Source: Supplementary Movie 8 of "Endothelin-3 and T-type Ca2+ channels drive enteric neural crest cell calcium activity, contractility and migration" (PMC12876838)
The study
The authors image calcium in enteric neural crest cells, the migrating precursors of the gut's nervous system, in guts dissected from mouse embryos (E10.5 to E12.5) and held in agarose. They apply drugs to test which signals and channels affect this activity and migration.

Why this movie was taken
It belongs to tests of purinergic (extracellular ATP) signalling while the endothelin receptor EDNRB is blocked. Labels give the treatments: BQ 10 µM (BQ788, EDNRB blocker) with ARL 100 µM (ARL 67156, which inhibits breakdown of extracellular ATP), then the same plus ATP 1 mM. Single greyscale panel; the signal is GCaMP6f, expressed in neural crest cells and brighter when intracellular calcium rises. Spinning-disk microscope; the general methods give x10 and 1 image per second. Printed clock 00:00 to 07:00 min; it is unsure whether filming was continuous. Scale bar 200 µm. The stage and gut region of this sample are not stated (most drug tests used E11.5).

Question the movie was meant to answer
With EDNRB blocked and ARL 67156 present, does adding ATP change calcium in the neural crest cell network, and if so where, when and for how long?

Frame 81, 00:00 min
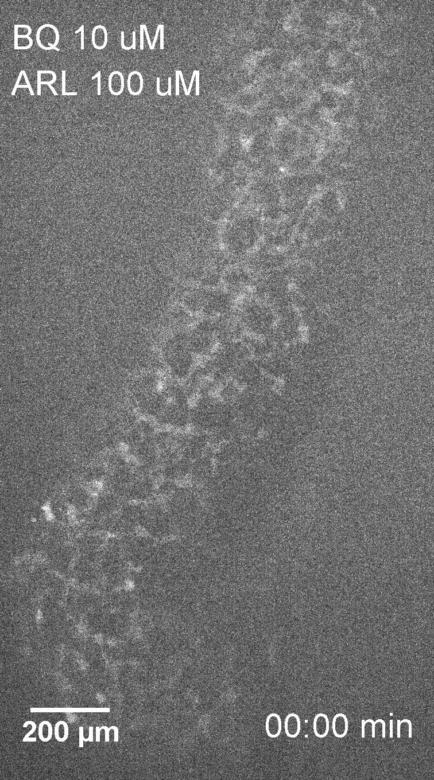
Enteric neural crest cells colonise the embryonic gut as connected chains, and here they form a mesh along the gut tube, their linked bodies and processes enclosing gaps presumably filled by gut mesenchyme that does not express GCaMP6f. The mesh looks thinner toward the lower end, but one frame cannot show whether this is the migration front or simply gut lying out of focus.

In other work, endothelin-3 from the mesenchyme activates EDNRB on these cells, a receptor that can release stored calcium through Gq and IP3. Extracellular ATP can also raise calcium, through P2Y receptors that empty stores or P2X channels that admit calcium, and ectonucleotidases normally break it down. BQ788 should silence the endothelin input while ARL 67156 slows ATP breakdown, so any ATP the tissue releases should last longer. Adding 1 mM ATP will then ask whether the network can still respond to a purinergic signal without EDNRB.

For now the network appears to be at low calcium: most cells barely exceed background, and only scattered cells or small clusters are brighter. Those may be in a calcium transient, or may simply express more sensor or overlap in depth; later frames must separate these. Endogenous ATP, even protected, is not producing network-wide activation at this moment.

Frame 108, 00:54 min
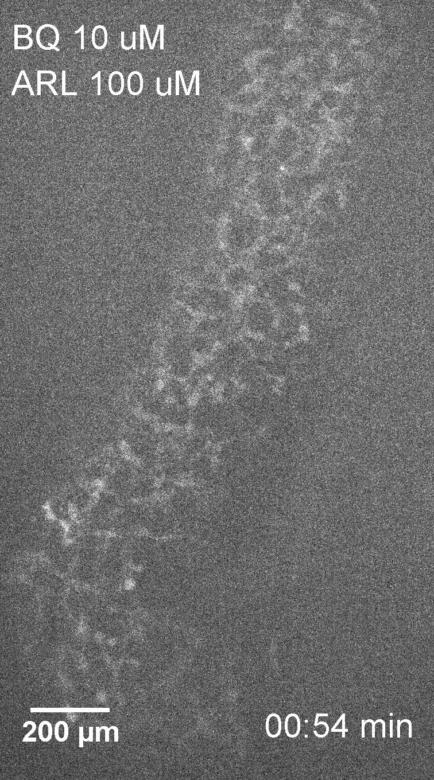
Single cells or small groups of neural crest cells are firing isolated calcium transients while the rest of the network stays quiet. In the lower mesh one arm of a branched unit lights at 00:20 and the rest by 00:22–00:24, so this may be two touching cells; it fades to baseline by about 00:40. A branched cell in the upper gut, over 1 mm away, fires separately from 00:30 to 00:36. A second branched unit, roughly 150 µm up the mesh from the first, lights from about 00:40 and is still bright at 00:54, and a small outer-edge cell flashes at 00:48–00:52. No wave is visible between them, so they are probably independent events.

Filled processes fit calcium rising throughout the cell, from stores or by entry. Locally released ATP is one possible trigger, since purinergic receptors have been reported to contribute to early enteric calcium transients (PMC11363105). Scattered transients also continue in this study's recording with BQ788 alone, so ARL 67156 need not explain them. If BQ788 blocks fully, this activity does not need EDNRB, and slowed ATP breakdown still does not recruit the network.

Several spots bright at the start hardly changed, so they probably reflect sensor level or overlapping cells.

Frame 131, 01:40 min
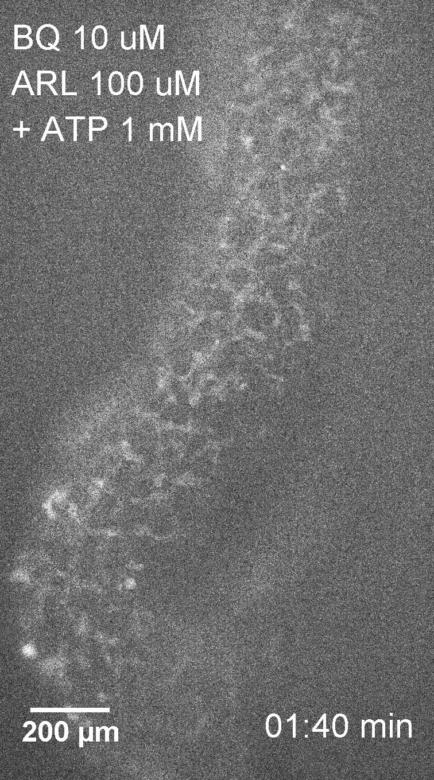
Neural crest cells along one flank of the gut begin to raise calcium at about the time ATP is added. A rounded cell at the outer edge of the lower mesh and a diffuse glow along the flank start to rise by 01:38, one view before the ATP label, so the label marks the addition only to within a few seconds. By 01:40 the rounded cell is bright and an arc of edge cells beside the second branched unit has lit, though the unit itself has not yet responded. A fainter glow grows beyond the opposite side of the lower mesh. The glow is probably out-of-focus cells responding deeper in the gut or in adjoining tissue. The sharp central mesh has scarcely changed, which argues against a simple focus shift.

Edge-first activation fits ATP mixing through the medium and diffusing in through the agarose, then opening P2X channels or engaging P2Y receptors on the most exposed cells. Mechanical disturbance from the addition could also contribute.

Until 01:36, activity stayed sparse: the branched unit faded by about 01:12, and one elongated cell nearby fired at 01:00–01:06. ARL with BQ788 therefore still recruited no network-wide response.

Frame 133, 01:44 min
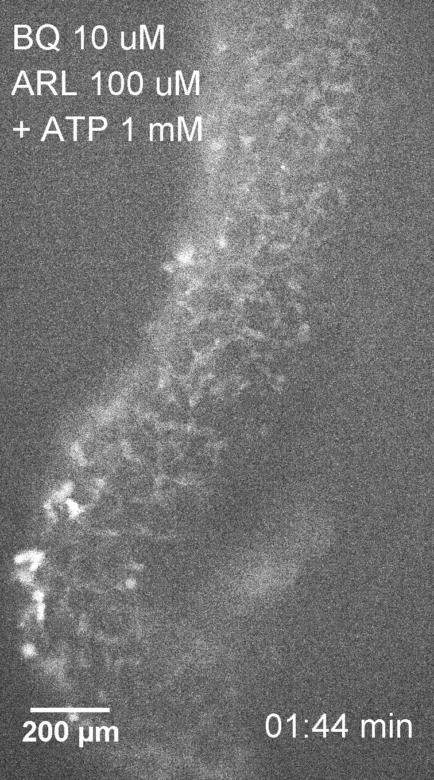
Neural crest cells along the exposed flank are now being recruited quickly into strong calcium rises, while the central mesh has yet to respond. At 01:42 an elongated cell on the outer edge of the lower mesh lights up. By 01:44 its neighbours along that edge and the upper part of the branched unit are also very bright, and the rounded cell that responded earlier stays high. A separate cluster on the same flank, roughly 700 µm up the gut from the branched unit, switches on by 01:44, and the diffuse flank glow between them also rose within a few seconds along its length.

Linking the earliest lower edge cells to that cluster would need a signal of very roughly 200 µm/s, far faster than intercellular calcium waves measured elsewhere, for example about 9–23 µm/s in astrocytes (PMC5640625). Bath ATP reaching many edge cells almost together therefore fits better, although local relay between touching cells remains possible. The central mesh keeps its position, which weakens gross movement as a cause but does not exclude mechanical stimulation.

The diffuse patch across from the lower mesh also strengthens, probably from out-of-focus GCaMP6f cells responding in another part of the tissue. EDNRB blockade has not prevented these responses.

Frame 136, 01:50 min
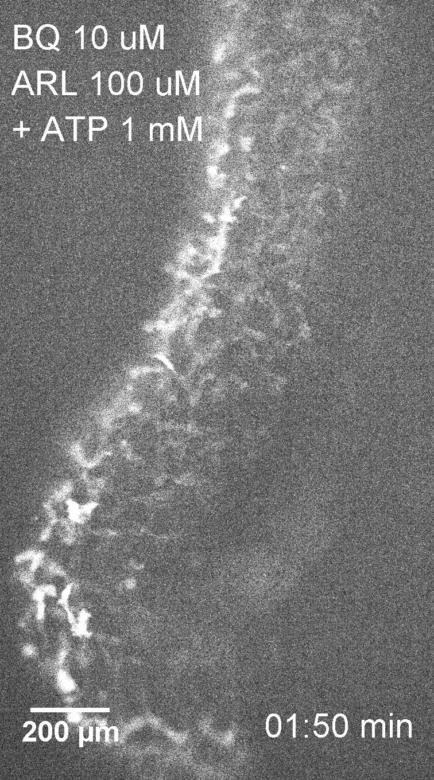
Neural crest cells along almost the whole exposed flank are now in a strong calcium rise, and activation has begun to move inward. By 01:46 the upper cluster and the lower edge are gaining active neighbours. By 01:50 cells up to about 500 µm above that cluster have joined, and a chain at the far lower end has lit too. This staggered recruitment probably reflects ATP in the bath reaching different parts of the flank at slightly different times.

In the lower mesh, an elongated cell just inside the edge starts to brighten at 01:48, and by 01:50 it and a branched neighbour, about 100 µm from the edge cells, are very bright. That is locally up to 15–20 µm/s, but averaged along the flank activation moves inward nearer 10 µm/s. Either could come from ATP diffusing into the tissue or from relay between touching cells.

Most early edge responders remain high, so their rises last at least several seconds. The central mesh stays quiet. The diffuse glow opposite is fading, perhaps because out-of-focus cells responded earlier and are recovering.

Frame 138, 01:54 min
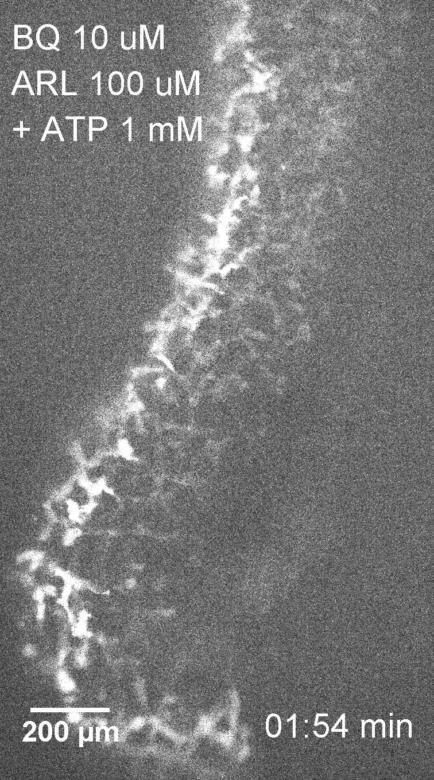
Calcium activation is advancing inward through the neural crest network, on a broad front along much of the exposed flank. Just inside cells already active at 01:50, new ones light up near the top, midway down and in the lower mesh. In the lower mesh, a curved cell brightens fully by 01:52, and a process pointing inward is bright by 01:54. This could be calcium spreading along one cell or passing to a touching neighbour.

Individual elongated cells add 50–100 µm at once, but the front averaged over the flank gains only about 35–40 µm in 4 s, or 9–10 µm/s. Parallel advance at separate levels suggests ATP diffusing from the flank: at 1 mM, it could plausibly exceed receptor threshold about 100 µm deep within seconds. Cell-to-cell relay could produce similar speeds.

At the far lower end, activation now reaches more cells, including some pointing up into the mesh, so this may be another exposed surface. A few early edge responders dim slightly, perhaps starting to recover, but most stay high. The central mesh remains quiet.

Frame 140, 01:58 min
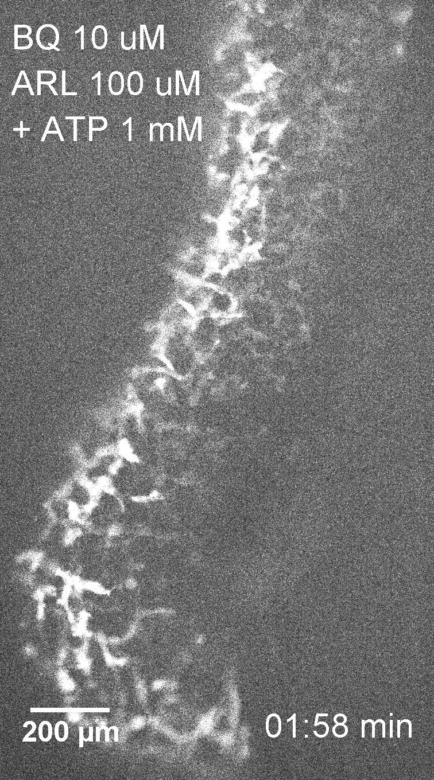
Calcium activation keeps moving inward through the neural crest network, recruiting the next cells along much of the flank. In the upper gut, cells just inside the active band light up between 01:56 and 01:58, extending it by about 50–70 µm in 4 s. Midway down, linked cells around a mesh gap brighten along its inner side by 01:56. The front therefore follows the network's chains, as expected since only these cells report calcium.

The lower mesh advances unevenly: a short elongated cell lights by 01:58 with a dim gap behind it. A long curved process there brightens too, its inner stretch already faintly visible before the part joining it to the active cells. Such skipping favours ATP reaching cells with different thresholds over strict contact relay, but out-of-focus links could be hidden.

The pace has not clearly slowed, as simple diffusion eventually should. Two spots on the opposite side near the top also brighten, perhaps another exposed surface. Some outermost cells near the top are dimming, probably beginning recovery, while the deeper mesh stays quiet.

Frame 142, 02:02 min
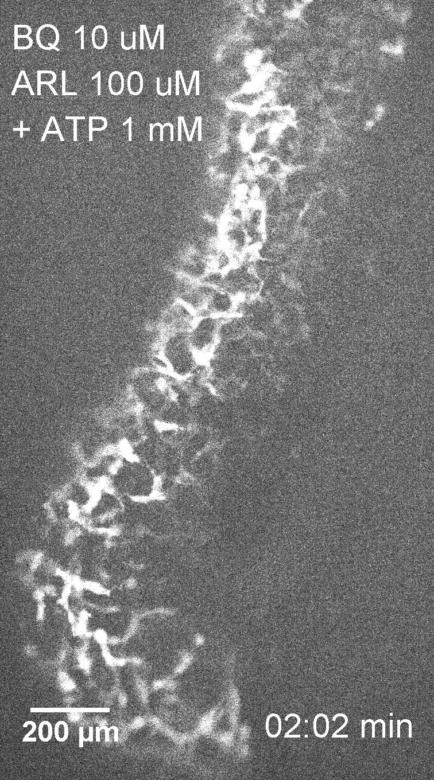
Calcium activation continues inward through the neural crest network and has also become established on the opposite flank. Midway down, a cell where chains meet at the inner side of a mesh gap lights up by 02:00, with an elongated cell just beyond it. By 02:02 a separate short cell farther down fires about 100 µm inside the edge, and a cell beside the previously lit elongated one brightens, completing the inner side of another gap. Fainter signals deeper in may be the next cells starting to rise.

Near the top, a pair of cells on the far flank switches on by 02:00, roughly 200 µm beyond the main front with dimmer network between. This strengthens the case for ATP entering from more than one exposed surface, although local relay could still help carry each front inward.

In the lower mesh, linked cells pointing inward also brighten by 02:00. An outer cell midway down dims as cells inside it fire, suggesting local recovery, but much of the flank remains high.

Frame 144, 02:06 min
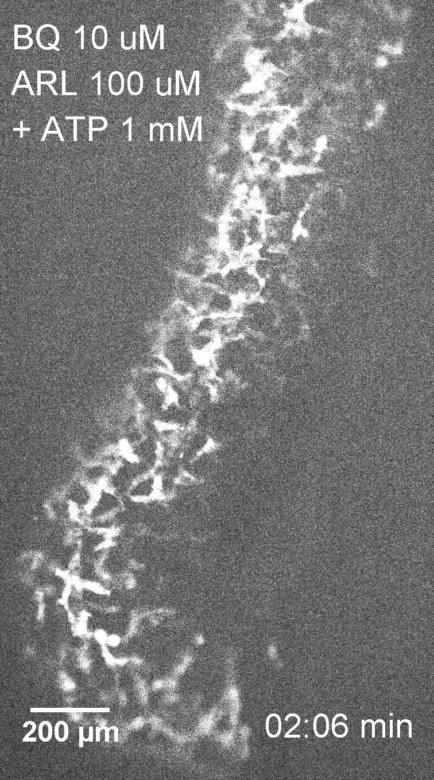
Calcium activation is now reaching neural crest cells deeper in the network, but in a patchy order. Midway down, a branched cell roughly 100 µm inside the nearest strongly active cells brightens by 02:04, with a smaller one beside it. Only by 02:06 does a long process between them and the active band fill in. Deeper cells responding first argues against strict contact relay, and fits spreading ATP meeting cells with different receptor levels or depths.

A process also lights up across a mesh gap that looked empty, so at least some gaps the first note assigned to mesenchyme contain quiet neural crest cells.

In the upper gut, linked cells extend the front inward by about 90 µm by 02:04, and an elongated cell below them brightens progressively. A rounded spot about 150 µm from the lower network appears by 02:06, probably a separate responder. Some outer cells midway dim, while much of the band stays high.

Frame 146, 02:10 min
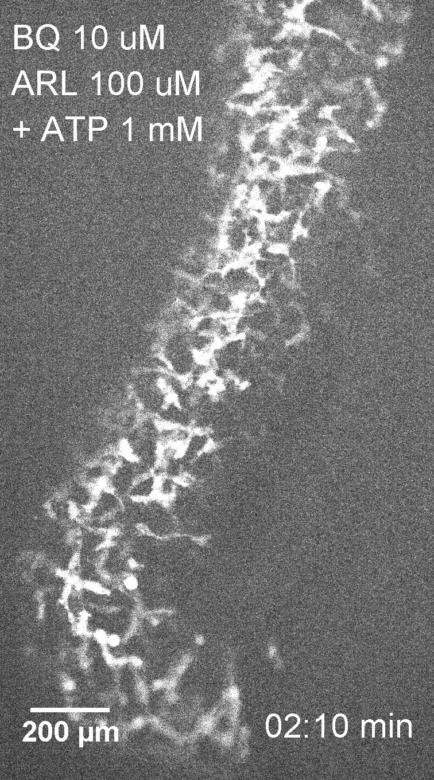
Calcium activation is still recruiting neural crest cells inward, and in the upper gut the main front is closing on the cells active along the opposite flank. Linked cells there light up by 02:10, extending activity roughly 80 µm locally in 4 s, while the far-flank cells fill into a more continuous chain. Averaged over the flank the front still advances at about 9 µm/s without clear slowing, which would fit ATP entering from both sides, or relay between cells.

Below the midway gaps, a slender unit nearly 200 µm long, either one cell or two joined by a process, rises from barely visible to distinct. Its inner end brightens no later than the end near the active cells, which fits ATP reaching its whole length better than a calcium wave travelling along it.

In the lower mesh, a dim rounded cell becomes very bright by 02:08 and a small neighbour follows by 02:10, so contact relay or a shared local stimulus remains possible. The branched unit among the early edge responders has already fallen to about 60% of its peak, while branched cells just inside it stay high, and an outer cluster near the top is dimming, so recovery is probably starting at the exposed edge.

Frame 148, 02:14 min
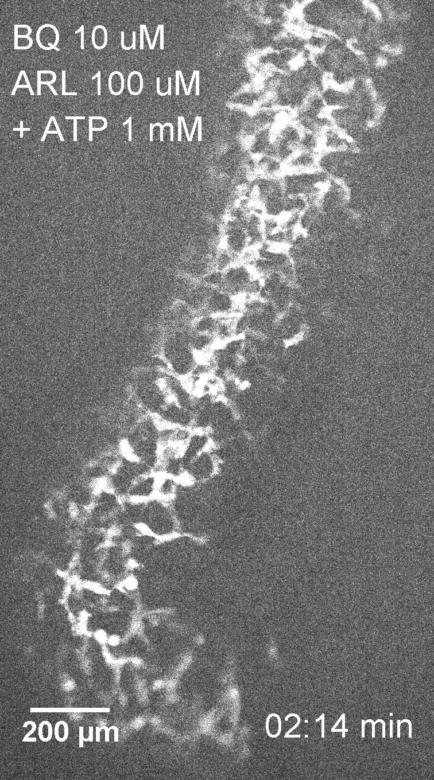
Calcium activation is still recruiting neural crest cells beyond the earlier front midway down, while the upper gut is now active across nearly its full width. Below the midway cluster, a thin chain fills inward from 02:12, very roughly 100 µm in 4 s. Since 01:44 the front midway along the gut has crossed nearly 300 µm at a nearly constant 9 µm/s on average. Diffusion from one side alone should slow with distance, so this even pace suggests ATP also entering from above or the far side, or local relay helping it along. A curved process linking two already active cells appears faintly at 02:12 and strengthens by 02:14. It may have a smaller calcium rise, or simply too little sensor volume to show early.

The slender unit becomes much brighter, especially its swollen outer end, probably a cell body, and a process joining its middle to the active network becomes clear. This weakens my earlier use of its two ends against a travelling wave, since relay could have entered midway.

On the opposite flank, an isolated elongated cell brightens by 02:12, and cells near the top do too, fitting ATP entry from several surfaces. Some outer cells near the top and at the far lower end dim modestly, probably recovering.

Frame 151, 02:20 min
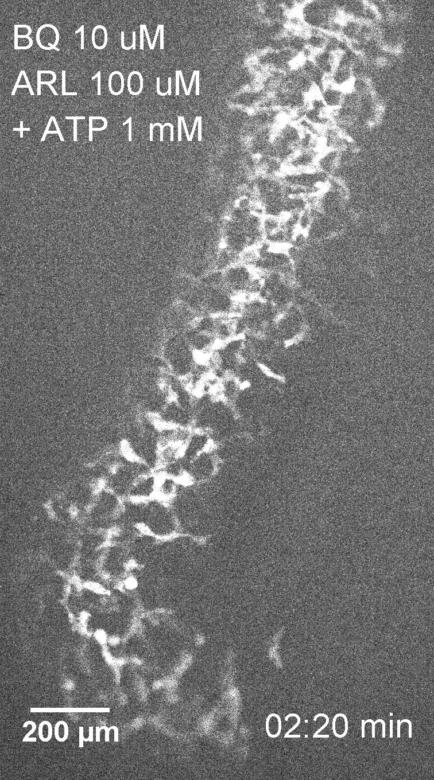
Neural crest cells on the first-exposed flank are now recovering while a few late responders still switch on deeper in, so the network is shifting from recruitment toward decay. Midway down, a curved process and the faint outer mesh on that flank lose signal steadily through 02:20, while most cells in the middle of the active band stay bright. Outside-first decline follows the order of activation. It probably reflects calcium clearance by pumps, with receptor desensitisation or store depletion possible, since bath ATP should still be present.

Past the midway cluster, an elongated cell roughly 75 µm from its nearest bright neighbours appears faintly at 02:18 and is intense by 02:20, with no bright link visible. The isolated "rounded spot" of 02:06 becomes an elongated, bent cell by 02:20, about 14 s after first appearing. Both favour ATP arriving through tissue over contact relay, though hidden links remain possible.

In the upper gut, cells between active chains also brighten. New recruitment is now sparse, perhaps because the front is slowing or few unresponsive cells remain in focus.

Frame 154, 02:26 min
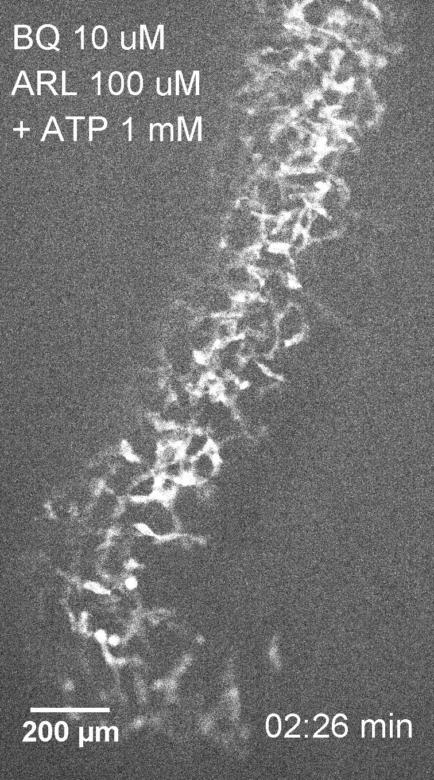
Decay now dominates in the neural crest cells on the first-exposed flank, while a last set of cells on the opposite, inner side is still switching on. From the top to the lower mesh, outer chains dim steadily through 02:26. In the lower mesh the early branched unit is back near baseline and cells just inside it are following, leaving rounded bodies bright. Those may clear calcium slowly or carry more sensor.

In the upper gut, a cell descends from a very bright one as a thin process. The process is visible first, then its far end begins to glow at 02:22 and is intense by 02:24, about 90 µm away. That order suggests calcium travelling along the process or relay between touching cells, although a thicker body responding late to ATP would look similar. Nearby, a crossing cell and a curved far-flank process strengthen by 02:22–02:24, as does the inner side of the midway ring.

Late responders differ in how long they hold calcium. The isolated elongated far-flank cell, lit by 02:12, has lost little signal by 02:26, so its rise already exceeds 14 s. The later elongated cell past the midway cluster, intense at 02:20, is already falling. Decay despite bath ATP still favours clearance or desensitisation.

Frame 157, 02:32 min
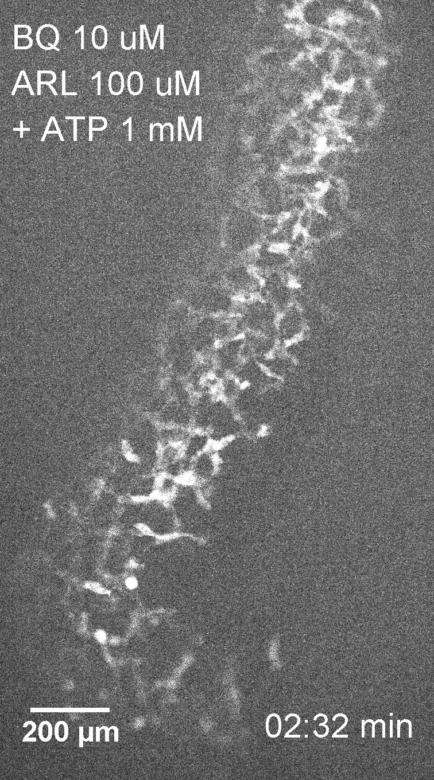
Most of the neural crest network is now lowering its calcium, while a few cells on the inner edge of the midway network still switch on. A small body about 140 µm beyond the midway ring becomes distinct by 02:28. Two thin links already reached toward it at 02:26: a faint process from the ring, and a chain descending from the upper side of the midway cluster that brightened first. Relay along the chain is therefore possible. The stretch nearest the ring brightens strongly only by 02:32, after the far body, so the ring itself is unlikely to have passed the signal on. ATP triggering cells at different times would also give this order, and thin processes report calcium poorly. Another process below the ring also strengthens by 02:32.

Decline now reaches further into the active band: a formerly intense cell on the outer side of the midway cluster dims steadily, as do outer chains near the top. One of the persistent rounded bodies in the lower mesh fades by 02:32, so high sensor level alone does not explain its persistence; it probably had a longer calcium rise. Its partner stays bright.

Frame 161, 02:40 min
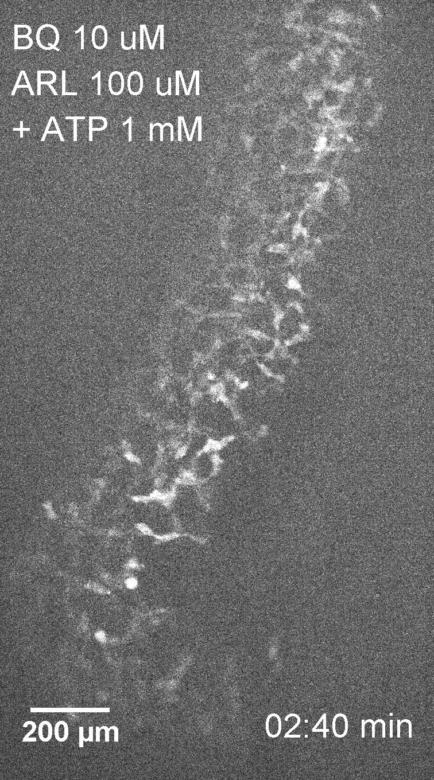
Recovery is now spreading inward through the neural crest network, following the path of activation. By 02:40 the outer mesh midway down, the horizontal chain above the ring and the far lower cells have faded, leaving high calcium mainly toward the inner side. Cells differ in duration: the small body beyond the ring has fallen to about a quarter of its peak about 12 s after it became distinct, while the slender unit below stays bright after some 30 s. This fits receptor desensitisation or emptied stores plus pumping, each set per cell. Local ATP may also fall as the added dose disperses; breakdown should be slowed by ARL 67156.

Late recruitment is rare, but some cells rise a second time. The elongated cell past the midway cluster dims to about 60% of its peak by 02:28, then brightens again to a second peak near 02:36, so its calcium is not simply running down. Renewed store release or continued ATP could explain this. Above the cluster, one bright stretch of a chain fades while the next stretch inward strengthens from 02:36, a shift of roughly 75 µm in 8 s. Calcium may be passing between linked cells, or the inner cell may simply have responded later.

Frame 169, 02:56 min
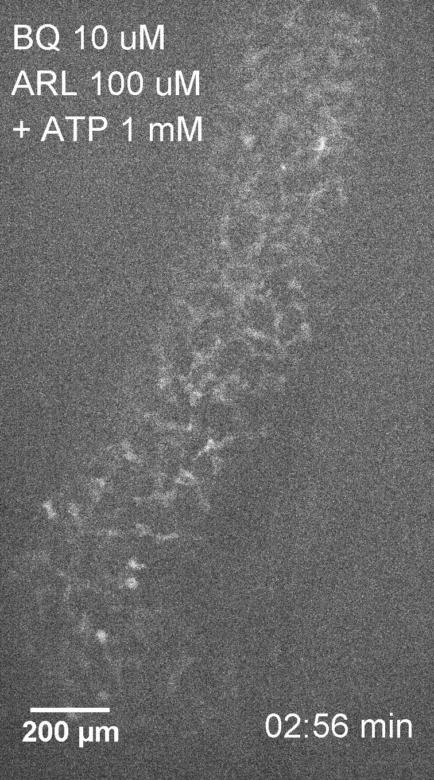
Neural crest cells across the inner network are now lowering their calcium together, bringing the response to ATP close to its end. The midway cluster, the ring and the slender unit were intense at 02:42, fall sharply by about 02:50, then fade more slowly. The mesh stays resolved, so focus loss is unlikely. In other cells, channels such as P2X7 stay open under millimolar ATP. This broad decay therefore better fits desensitising receptors or P2Y-driven store release, if ATP remains high. ARL 67156 is a competitive inhibitor (PMC3594229), so 1 mM ATP may still be partly broken down.

Not every cell declines smoothly: a far-flank cell in the upper gut dims by 02:48–02:50, then partly brightens again by 02:52–02:56, and a rounded body in the lower mesh also rises briefly at about 02:52. Such second peaks in single cells suggest renewed calcium release or entry before recovery completes. The small body beyond the ring stays faintly visible until about 02:50. The other persistent rounded body in the lower mesh finally dims.

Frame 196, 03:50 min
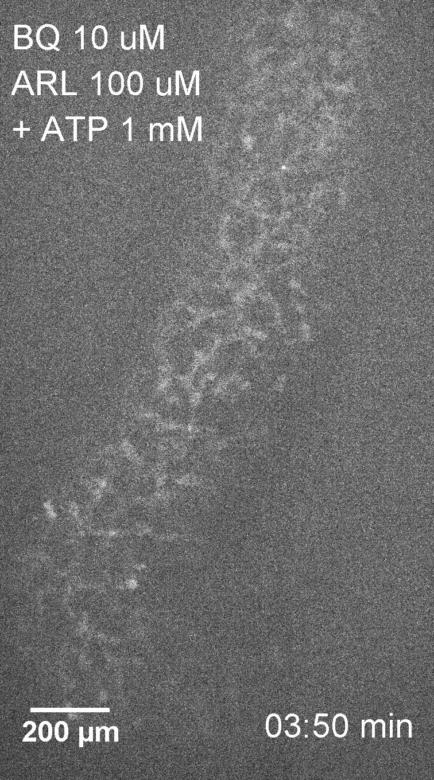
The neural crest network has finished its main calcium response to ATP and settled into a quiet, low-calcium state. The last active cells recover first: by 03:04 the far-flank cell that had re-brightened in the upper gut and the persistent rounded body in the lower mesh are down, and the slender unit is fading, nearly lost by about 03:14. After that the mesh barely changes through 03:50, and its resting signal is back within about 10% of the level before ATP. The network-wide rise therefore lasted roughly 90 s from first recruitment. Single cells stayed above half of their peak for about 10–35 s, typically 20 s; the first-exposed edge had the shortest rises, about 14 s, against about 25 s for cells 200–300 µm across.

This single episode, with no second wave although no washout is indicated, fits receptors that desensitise or stores not yet refilled. ATP loss by dilution or breakdown remains possible, and only a second dose could separate these.

No strong isolated transient appears after 03:14; one short process in the lower mesh brightens only weakly from 03:28 to about 03:44. A cluster on the lower outer edge stays steadily bright, probably from high sensor level or overlapping cells.

